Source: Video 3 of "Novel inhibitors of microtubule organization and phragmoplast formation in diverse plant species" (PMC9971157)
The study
The authors screened chemical libraries on Arabidopsis zygotes grown in cultured ovules, looking for compounds that act on plant cell division, and then used live imaging in other plant cells to examine the compounds they picked. Two of these, PD-180970 and PP2, are known as tyrosine kinase inhibitors in animals.

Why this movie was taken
To see how these compounds act in a different plant cell type, cultured tobacco BY-2 cells. The strain, BY-GTRC, expresses GFP-α-tubulin (microtubules, shown green) and RFP-labelled centromeric histone CenH3 (centromeres, in the nuclei, shown magenta). There are four labelled panels: DMSO (solvent control, top left), oryzalin (a known microtubule inhibitor, top right), PD-180970 (bottom left) and PP2 (bottom right). The methods give 10 µM for the compounds and 1 µM for oryzalin, in 0.1% DMSO. Maximum-intensity projections from a confocal system, one frame every 10 min; the printed clock (h:min from the first frame) runs from 00:00 to 07:00. Scale bar 100 µm.

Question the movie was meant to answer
What do the microtubules and the centromere-marked nuclei do over time in each compound, and how does each panel compare with the DMSO control?

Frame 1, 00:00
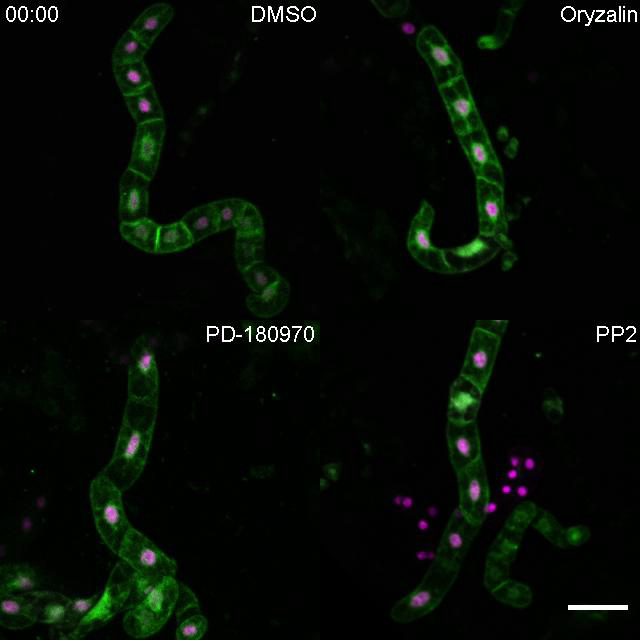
Each filament is a file of tobacco BY-2 cells, built by repeated divisions across its long axis. GFP-α-tubulin reports microtubules plus unpolymerised tubulin, while RFP-CenH3 marks the centromeres, which at this scale merge into one patch per nucleus. In plant cells generally, cortical microtubules guide wall deposition in interphase. A preprophase band then marks the division site, a spindle separates the chromosomes, and a phragmoplast expands outward to build the cell plate. Oryzalin binds tubulin and blocks polymerisation, so it shows what microtubule loss looks like. The test is whether PD-180970 and PP2 resemble it, stall division at another step, or leave division like the DMSO control.

Most cells in all four panels are now in interphase or preparing to divide, with a compact CenH3 patch in a single nucleus and tubulin at the periphery and around the nucleus. Two long control cells gather tubulin around elongated nuclei, possibly before mitosis. Farther along, a tubulin-rich partition between two nuclei suggests a division finished recently. Some treated cells look mitotic already. One oryzalin cell and one cell in the lower PD-180970 group hold dense central tubulin with only diffuse CenH3. One PP2 cell is further on, its weak CenH3 split into two spots within the tubulin, so it is probably in anaphase or just past it. The panels therefore start from mixed cell-cycle stages, and no drug effect can be judged yet.

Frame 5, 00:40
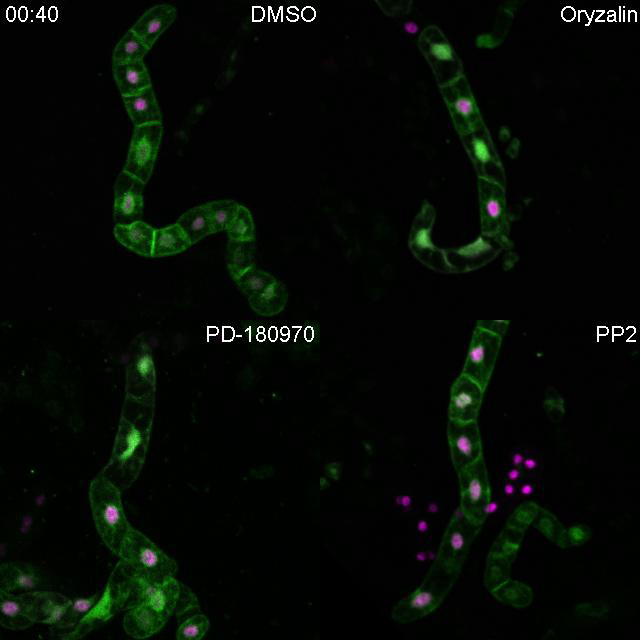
Several oryzalin and PD-180970 cells enter mitosis. In oryzalin, three more cells change in turn, at about 00:10, 00:20 and 00:30: each abruptly loses its distinct CenH3 patch while tubulin floods the nuclear region and the cortex dims. Nuclear envelope breakdown probably admits tubulin and lets unbound CenH3 disperse, rather than centromeres being lost. The tubulin remains a smooth mass without a clear spindle, as expected if oryzalin blocks polymerisation. The cell already in this state at 00:00 has formed no phragmoplast.

Two PD-180970 cells make the same switch around 00:20, and the larger one's tubulin becomes a bent, irregular mass. This resembles oryzalin, but a distorted spindle is still possible.

The PP2 cell that was mitotic at the start is leaving mitosis with two sets of centromeres. Two CenH3 patches, about 13 to 17 µm apart, brighten side by side from 00:10 to 00:40 as the tubulin around them fades. PP2 therefore lets chromosomes separate at least partly, yet no phragmoplast ring or partition appears between the sets.

The long control cells have not entered mitosis, so normal timing is still missing. Their neighbours' bright partition keeps the same width for 40 minutes, so it is a standing wall rich in tubulin rather than a phragmoplast still growing.

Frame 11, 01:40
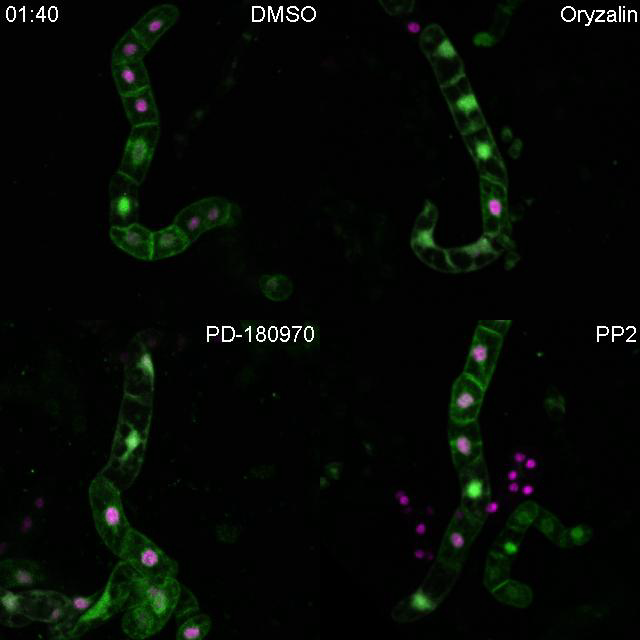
The control now supplies a normal mitotic entry, and first marks its division site. From about 00:50 to 01:20 the shorter of the two long DMSO cells sheathes its nucleus in tubulin and carries bright tubulin at the cortex on either side of it, the side view of a preprophase band. At 01:30 the band is gone, the distinct CenH3 patch is lost, and tubulin fills the nuclear region as a compact body elongated along the file, probably a spindle assembling after envelope breakdown. In plants the band normally disassembles as the envelope breaks down (PMC4410512). The far end of this file fades as it drifts out of the imaged volume, which is not microtubule loss.

PP2 leaves this step intact: three cells in its file show paired cortical bright spots beside the nucleus before dividing. The end cell and a cell farther up then enter mitosis at about 01:30 to 01:40, the latter with a compact, control-like body. The cell whose two CenH3 patches lay side by side has only one, lobed patch by 01:00, so its division has failed.

The oryzalin cell that switches at about 01:20 shows no such band beforehand. A cell in the lower PD-180970 group switches at about 01:30. The earlier cells in both panels remain undivided, their tubulin becoming irregular masses with cytoplasmic strands, without phragmoplasts. PD-180970 increasingly resembles oryzalin, suggesting failed spindle organisation.

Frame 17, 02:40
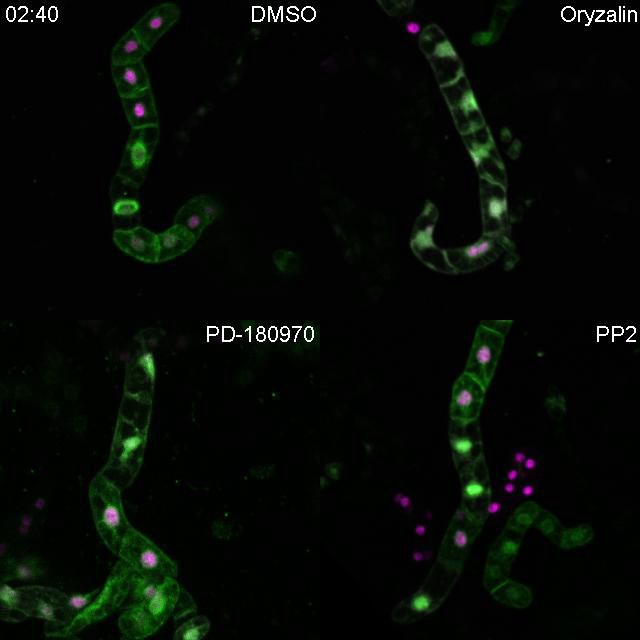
The control cell has reached cytokinesis. Its compact spindle elongates along the file at 02:20, flattens across the cell by 02:30 and opens into a ring at 02:40. A ring is what an expanding phragmoplast should look like as its microtubules clear from the centre, so mitotic entry to phragmoplast ring took about 70 min. No daughter CenH3 patches are distinct yet. The neighbouring long cell shows bright cortical spots flanking its nucleus from about 01:50 to 02:30, a preprophase band, and now sheathes its nucleus in tubulin, as in prophase.

In oryzalin, another cell enters mitosis at 02:40 without a visible band beforehand, forming a shapeless mass. In the bend, the cell already in mitosis at the start regains CenH3 from about 02:10 as one lobed patch, suggesting it left mitosis without separating its chromosomes and rebuilt a single misshapen nucleus. CenH3 signal brightens across the whole panel at 02:40, so part of the last jump is detection.

The earlier PD-180970 cells remain blocked with irregular masses, and a lower-group cell has newly lost its distinct patch.

PP2 looks different: one cell's tubulin holds a transverse bar, about 26 µm across the file and 20 µm along it, and its neighbour loses its preprophase band and follows after entering around 02:10. These are probably broad spindles. The first has not split after a control-like interval, suggesting delay.

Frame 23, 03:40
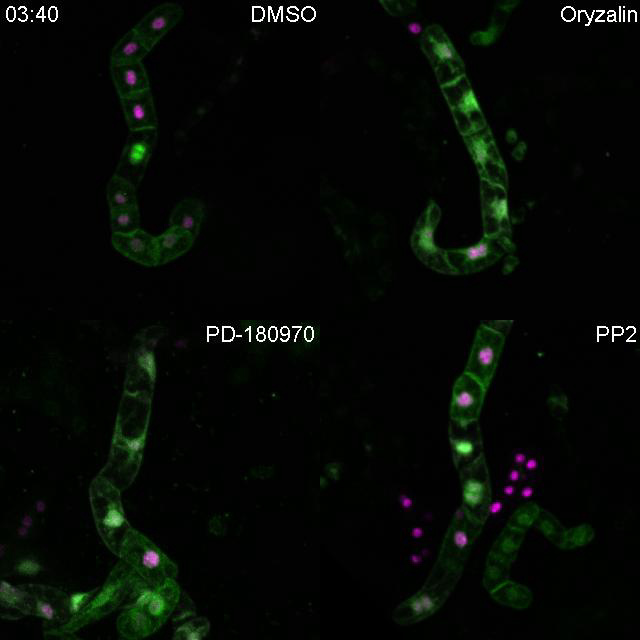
The control completes a division and starts another. Its phragmoplast ring widens by 02:50, then disperses at 03:00 into tubulin around two reforming nuclei. Paired CenH3 patches, about 21 to 26 µm apart at 03:20 to 03:30, flank the new division plane about two hours after mitotic entry, then move apart to about 35 µm by 03:40. The neighbouring control cell enters mitosis at 02:50, and its compact spindle becomes two parallel bands at 03:40, probably late anaphase or an early phragmoplast.

Oryzalin cells remain undivided, with tubulin spreading into cytoplasmic strands and the lobed CenH3 patch still single. PD-180970 cells still enter mitosis: the cell below the upper file's blocked cells switches at 02:50, without a visible preprophase band beforehand, and a lower-group cell around 03:10. Others now leave it undivided. The larger upper cell's tubulin mass collapses at 03:30 into strands radiating from one CenH3 patch, about 3 hours after entry, and the lower-group cell that was mitotic at the start brightens a single patch from about 03:00.

In PP2, two cells split their tubulin late, at about 03:10 to 03:20, and each shows two CenH3 patches about 16 to 18 µm apart by 03:40: the lower bar in the file and the end cell. Chromosomes therefore separate after delay, though no widening ring is seen. The upper bar stays compact roughly 90 minutes after entry.

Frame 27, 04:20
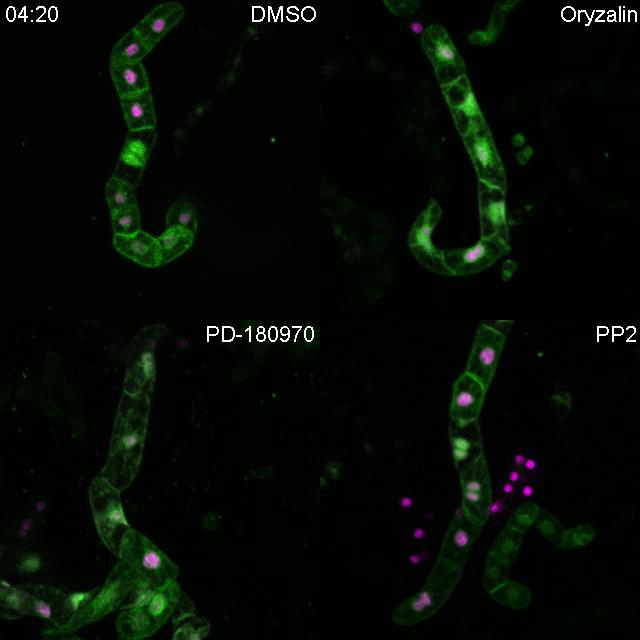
The second control cell completes cytokinesis. Its two bands draw into one transverse plate at 03:50, so 03:40 was probably late anaphase. The phragmoplast spans the cell with bright edges at 04:00, then disperses by 04:20 into tubulin around two presumptive daughter nuclei, about 90 minutes after mitotic entry. The first pair of daughter nuclei has meanwhile moved to about 40 µm apart.

PP2 delays chromosome separation rather than abolishing it. The upper bar splits at 04:00, about 110 minutes after entry against roughly 50 in the control, and shows two CenH3 patches about 17 µm apart by 04:20. The lower cell's pair reaches about 23 µm at 03:50, like the first control pair when it became distinct, but then closes to about 17 µm instead of moving farther apart. The end cell's two patches close into one lobed patch by about 04:10. None shows a widening ring or clear partition. The failure therefore probably lies in cytokinesis, although a phragmoplast lasting only minutes could fall between frames.

In oryzalin, the top cell regains a single CenH3 patch by about 03:50, the third cell from about 04:00 and the end cell of the bend from about 04:10, each roughly 3.5 hours or more after entering mitosis. In PD-180970, the larger upper cell keeps its single patch and the top cell's tubulin mass fades without daughters. PD-180970 therefore also resembles oryzalin in its outcome, slippage out of mitosis with one nucleus.

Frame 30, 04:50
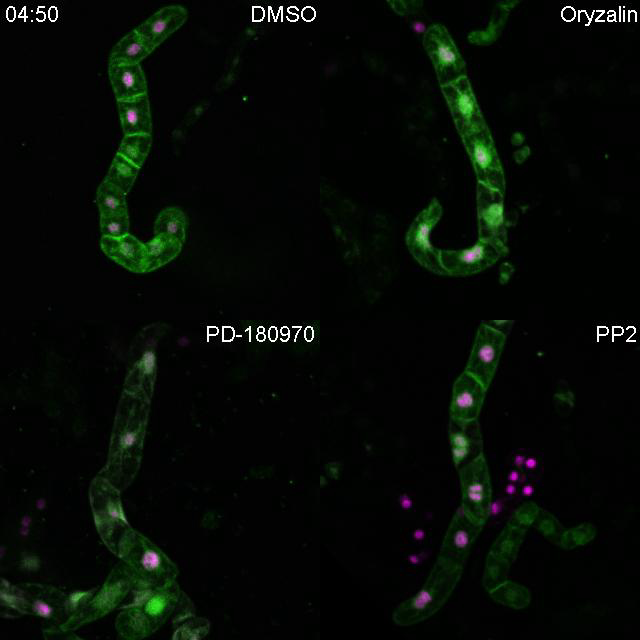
The second control division now leaves two separate daughters, about two hours after mitotic entry, matching the first. A tubulin-lined partition sharpens between the nuclei by 04:40, and by 04:50 each daughter shows a faint CenH3 patch and a tubulin-lined periphery. Cortical microtubules are probably reassembling along the new wall. The brief control dimming at 04:30 affects the whole file, so it is not depolymerisation.

In PP2, the upper dividing cell now also shows two CenH3 patches about 20 µm apart, confirming that its chromosome sets separated. The lower cell's pair has closed further, to about 13 µm, while the first control pair stays more than 40 µm apart. No bright partition lies between either PP2 pair, strengthening the case for impaired cytokinesis: without a cell plate, nothing keeps the sister nuclei apart.

PD-180970 still permits mitotic entry: a lower-group cell with tubulin around its nucleus loses its faint CenH3 signal at about 04:40 as tubulin fills the nuclear region in a dense, smooth mass. The bent upper-file cell regains one small patch, probably another undivided exit. In oryzalin, the third cell and the end cell beyond the bend now hold clear single CenH3 patches, so they too have rebuilt one nucleus. The second cell and the last to enter keep rounded tubulin masses with indistinct CenH3.

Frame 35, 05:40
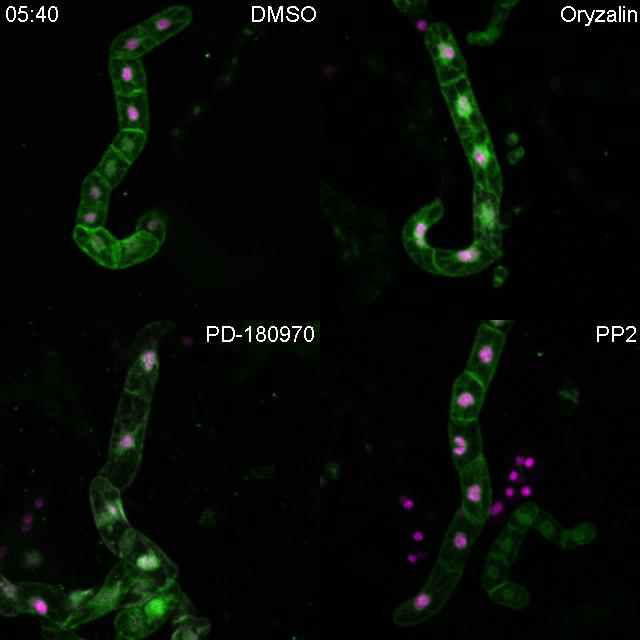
PP2-treated cells now undo their chromosome separation instead of completing division. The lower cell's paired CenH3 patches draw into one lobed patch by about 05:20, with its lobes only about 9 µm apart. The upper cell's pair, still about 18 µm apart, joins along one side into a curved patch from about 05:20, as mitotic tubulin fades without leaving a partition. Cytokinesis has failed, and the sister nuclei have come together. They may have fused, remained linked by trailing chromosomes and been enclosed in one envelope, or simply be pressed against each other in projection.

PD-180970 still does not block mitotic entry. The cell below the bend loses its distinct CenH3 patch at 05:00, having shown no preprophase band, and holds a smooth tubulin mass for 40 minutes, with no clear spindle. Above it, two undivided cells strengthen single CenH3 patches, supporting slippage. Oryzalin cells do the same in the middle of the file: the second cell's single patch emerges from about 05:20, 4 hours after it entered mitosis. The cell that entered at 02:40 loosens its tubulin mass without a distinct patch.

Control daughters stay separate, and their shared wall loses its excess tubulin brightness, consistent with a return to interphase.

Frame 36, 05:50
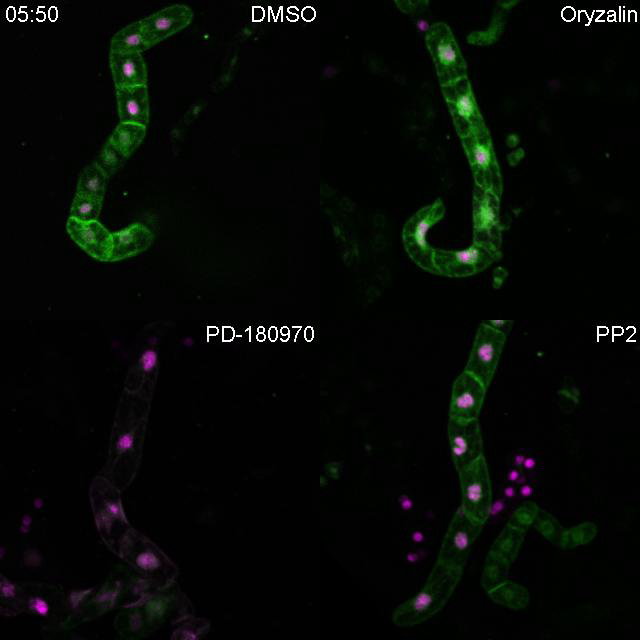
The PD-180970 cells have probably not lost their microtubules in this interval. GFP-α-tubulin signal drops across nearly the whole panel at once, including cells at different stages, while CenH3 stays bright. Depolymerisation would release tubulin into the cytoplasm rather than remove it, so a lapse in GFP excitation or detection is more likely.

The dimming does show CenH3 more clearly. The two upper undivided cells and the bent cell each keep one patch. The cell below the bend has a broad CenH3 signal where its tubulin mass lies, undivided and without a partner. This signal is as strong as ten minutes ago but little over half of what its nucleus held before mitotic entry at 05:00, when it fell to about a third. The loss of the distinct patch at entry was therefore a real dispersal of CenH3, with some remaining on the chromosomes, and not just masking by overlying tubulin.

PP2 cells keep lobed or curved CenH3 patches without a new partition, still consistent with failed division. Oryzalin cells remain undivided, and the visible control daughters stay separate.

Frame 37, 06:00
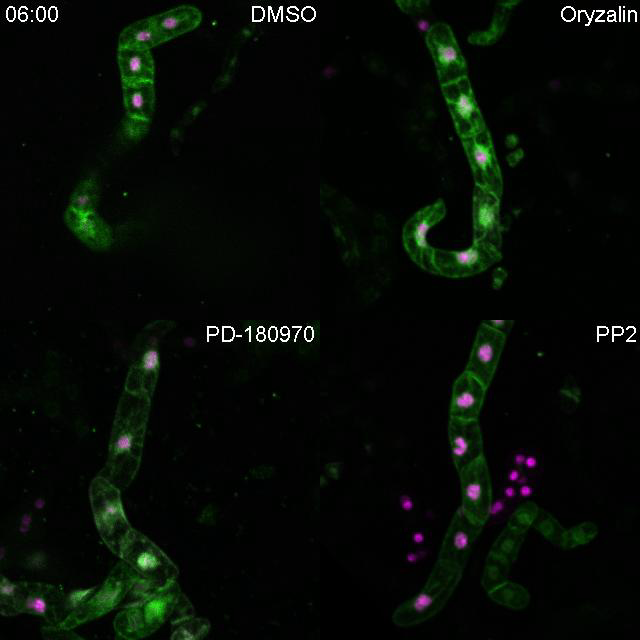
The PD-180970 cells had not lost their microtubules. GFP-α-tubulin returns across the whole panel within 10 minutes, at cell edges, in cytoplasmic strands and around nuclei, in cells at different stages, which supports a lapse in GFP detection at 05:50. The cell below the bend still has one rounded body in which tubulin and CenH3 overlap, with no partner nucleus or new partition. It may be rebuilding a single nucleus, but the overlap makes its stage uncertain. A lower-group cell keeps a dense tubulin mass without a visible spindle or phragmoplast, so it is probably still held in mitosis.

The middle and far end of the control file fade and blur as they leave the imaged volume, so this is not a cell response. The four upper control cells stay in view, each with its own compact CenH3 patch.

Oryzalin and PP2 cells barely change. PP2 nuclei remain lobed, one with a curved CenH3 patch, and none regains separate daughters, consistent with a stable failed-division outcome.

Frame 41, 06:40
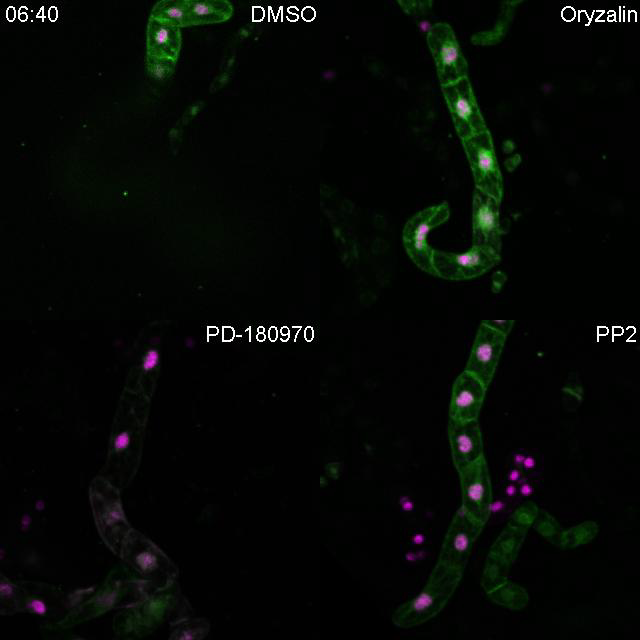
Oryzalin-treated cells continue to leave mitosis without dividing. In the second and third cells of the file, the pale tubulin–CenH3 overlap resolves into a clearer single CenH3 patch, with tubulin around it and in strands reaching the cortex. A nuclear envelope has probably re-formed and is excluding tubulin again. The cell that entered mitosis at 02:40 is following: a single CenH3 patch begins to stand out from its tubulin mass at about 06:20 to 06:40. That is close to 4 hours after entry, about as long as the other oryzalin cells took, so it is the last to recover because it entered last and not because its arrest is unusual.

PP2 nuclei stay single and undivided. The curved CenH3 patch closes into a rounder, lobed one, as if the two joined halves are drawing together, though rotation could look similar. No new partition appears.

In PD-180970, GFP drops panel-wide again at 06:40, as at 05:50, so this is probably another detection lapse. Before it, the lower-group cell that entered mitosis at 04:40 had begun to lose the compact outline of its tubulin mass. The upper cells each keep one strong CenH3 patch, and the cell below the bend keeps a broad, unpartnered signal.

Control cells still in view remain separate with compact nuclei; the others drift out of the imaged volume.

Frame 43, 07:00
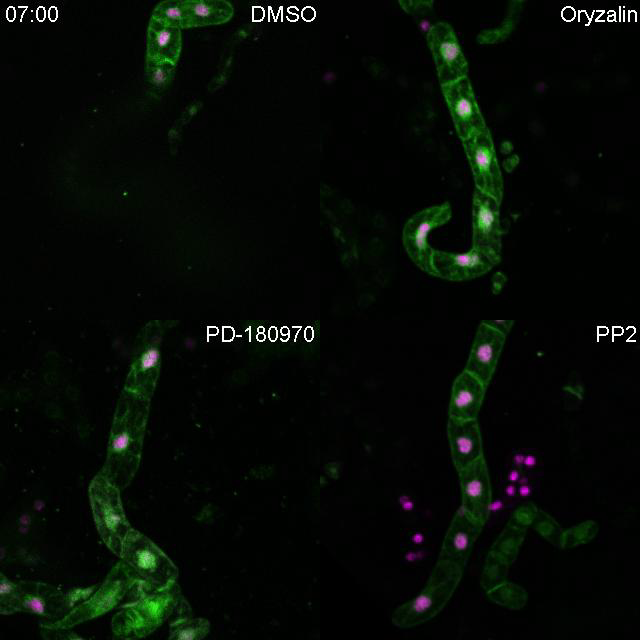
PD-180970-treated cells are still undivided at the end. Tubulin signal returns across the panel at 06:50, confirming that the 06:40 drop was another detection lapse. The cell below the bend, about two hours after mitotic entry, still holds one rounded body where tubulin and CenH3 overlap, with no partner nucleus or partition; both control divisions had separate daughters by this age. The two cells above the bend keep strong single CenH3 patches, while the bent cell's small patch stays weak. The lower-group cell that entered at 04:40 now has a ragged tubulin mass instead of a compact one, perhaps starting to slip.

In oryzalin, the cell that entered mitosis at 02:40 now shows a more distinct CenH3 patch in its tubulin mass, so all six cells of the file hold one nucleus. PP2 nuclei stay single and lobed, without new partitions, and control daughters have left the imaged volume.

Overall, none of the compounds prevents mitotic entry. PD-180970 resembles oryzalin, with no visible preprophase band in the cells that can be followed, disordered mitotic tubulin and slippage after about 3 hours or more. This probably reflects impaired microtubule assembly, although direct binding to tubulin is untested here. PP2 allows preprophase bands, compact spindles and a late chromosome separation, but no lasting phragmoplast or partition forms and the sister nuclei come back together.

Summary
BY-2 cells divide by swapping one microtubule array for another: a preprophase band marks the site, a spindle separates the chromosomes, then a phragmoplast widens to build the partition. The DMSO cells showed this twice. One carried a band until 01:20, entered mitosis at 01:30, formed a phragmoplast ring at 02:40 and had paired CenH3 patches by 03:30, which moved to about 40 µm apart. Its neighbour entered at 02:50, split its spindle at about 03:40 and held two daughters by 04:50.

Oryzalin cells entered mitosis between 00:10 and 02:40 without visible bands, and their tubulin formed shapeless masses. Each regained a single CenH3 patch about 3.5 to 4 hours later and did not divide. PD-180970 cells entered from 00:20 to 05:00, with similar masses. One upper cell's mass collapsed around a single patch at 03:30, and the last to enter remained unresolved.

Three PP2 cells formed bands, entered mitosis between 01:30 and 02:10 and split late, at about 03:10 to 04:00. A fourth was already splitting at 00:00. All four showed paired CenH3 patches, up to about 23 µm apart, that closed into one lobed or curved patch (01:00, 04:10, 05:20, 05:40) with no partition.

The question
The movie answers largely at the level of whole cells. Unlike DMSO cells, which completed division (02:40, 04:50), followed cells in all three compounds entered mitosis but produced no lasting daughters. PD-180970 most resembles oryzalin, with irregular tubulin masses at 02:40 and single CenH3 patches at 05:50 and 07:00, probably because spindle assembly fails. PP2 acts later. It leaves preprophase bands (01:20) and compact spindles (02:40), prolongs the time from entry to splitting to about 100–110 minutes against 50–60 in DMSO, and allows separation (04:50). No widening phragmoplast or partition follows, so cytokinesis fails and the nuclei end up lobed and single in view (05:50, 07:00).

Individual microtubules are unresolved, few cells are followed, a phragmoplast lasting under 10 minutes could be missed, signal levels change in the PD-180970 and oryzalin panels, and much of the control drifts away. Neither the compounds' target nor their effect on interphase arrays can be judged.

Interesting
1. In PP2, sister CenH3 patches separate about as far as the control's do at first, then rejoin. With no cell plate between them, two nuclei may drift together and fuse or overlap in projection, or lagging chromosomes may have tied them into one envelope. Another PP2-treated BY-2 cell from this study, filmed with a histone marker, kept two nuclei side by side, which favours contact without fusion. Confidence in the rejoining is high, in its mechanism low. Nuclear-envelope markers in three dimensions, with DNA content measurements, would distinguish these.

2. In oryzalin, tubulin stays concentrated for hours where the nucleus was. Unpolymerised tubulin may be retained there, short microtubules may survive, or cytoplasm may simply be thicker there. The enrichment is clear, its cause uncertain. Photobleaching recovery, a free fluorescent protein control and higher oryzalin doses could test this.

3. Oryzalin arrest is similar in length from cell to cell: five cells that entered between 00:10 and 02:40 each regained a CenH3 patch roughly 3.5 to 4 hours later, and an upper PD-180970 cell loosened its mass after about 3. A checkpoint that decays at a steady rate would explain this. Plant checkpoint proteins do gather on unattached kinetochores in tobacco cells given a microtubule drug (PMC2728542). Confidence in the timing is moderate, in the cause low. The PP2 delay before separation might use the same checkpoint. Cyclin B and checkpoint reporters, or a checkpoint mutant, would test both.

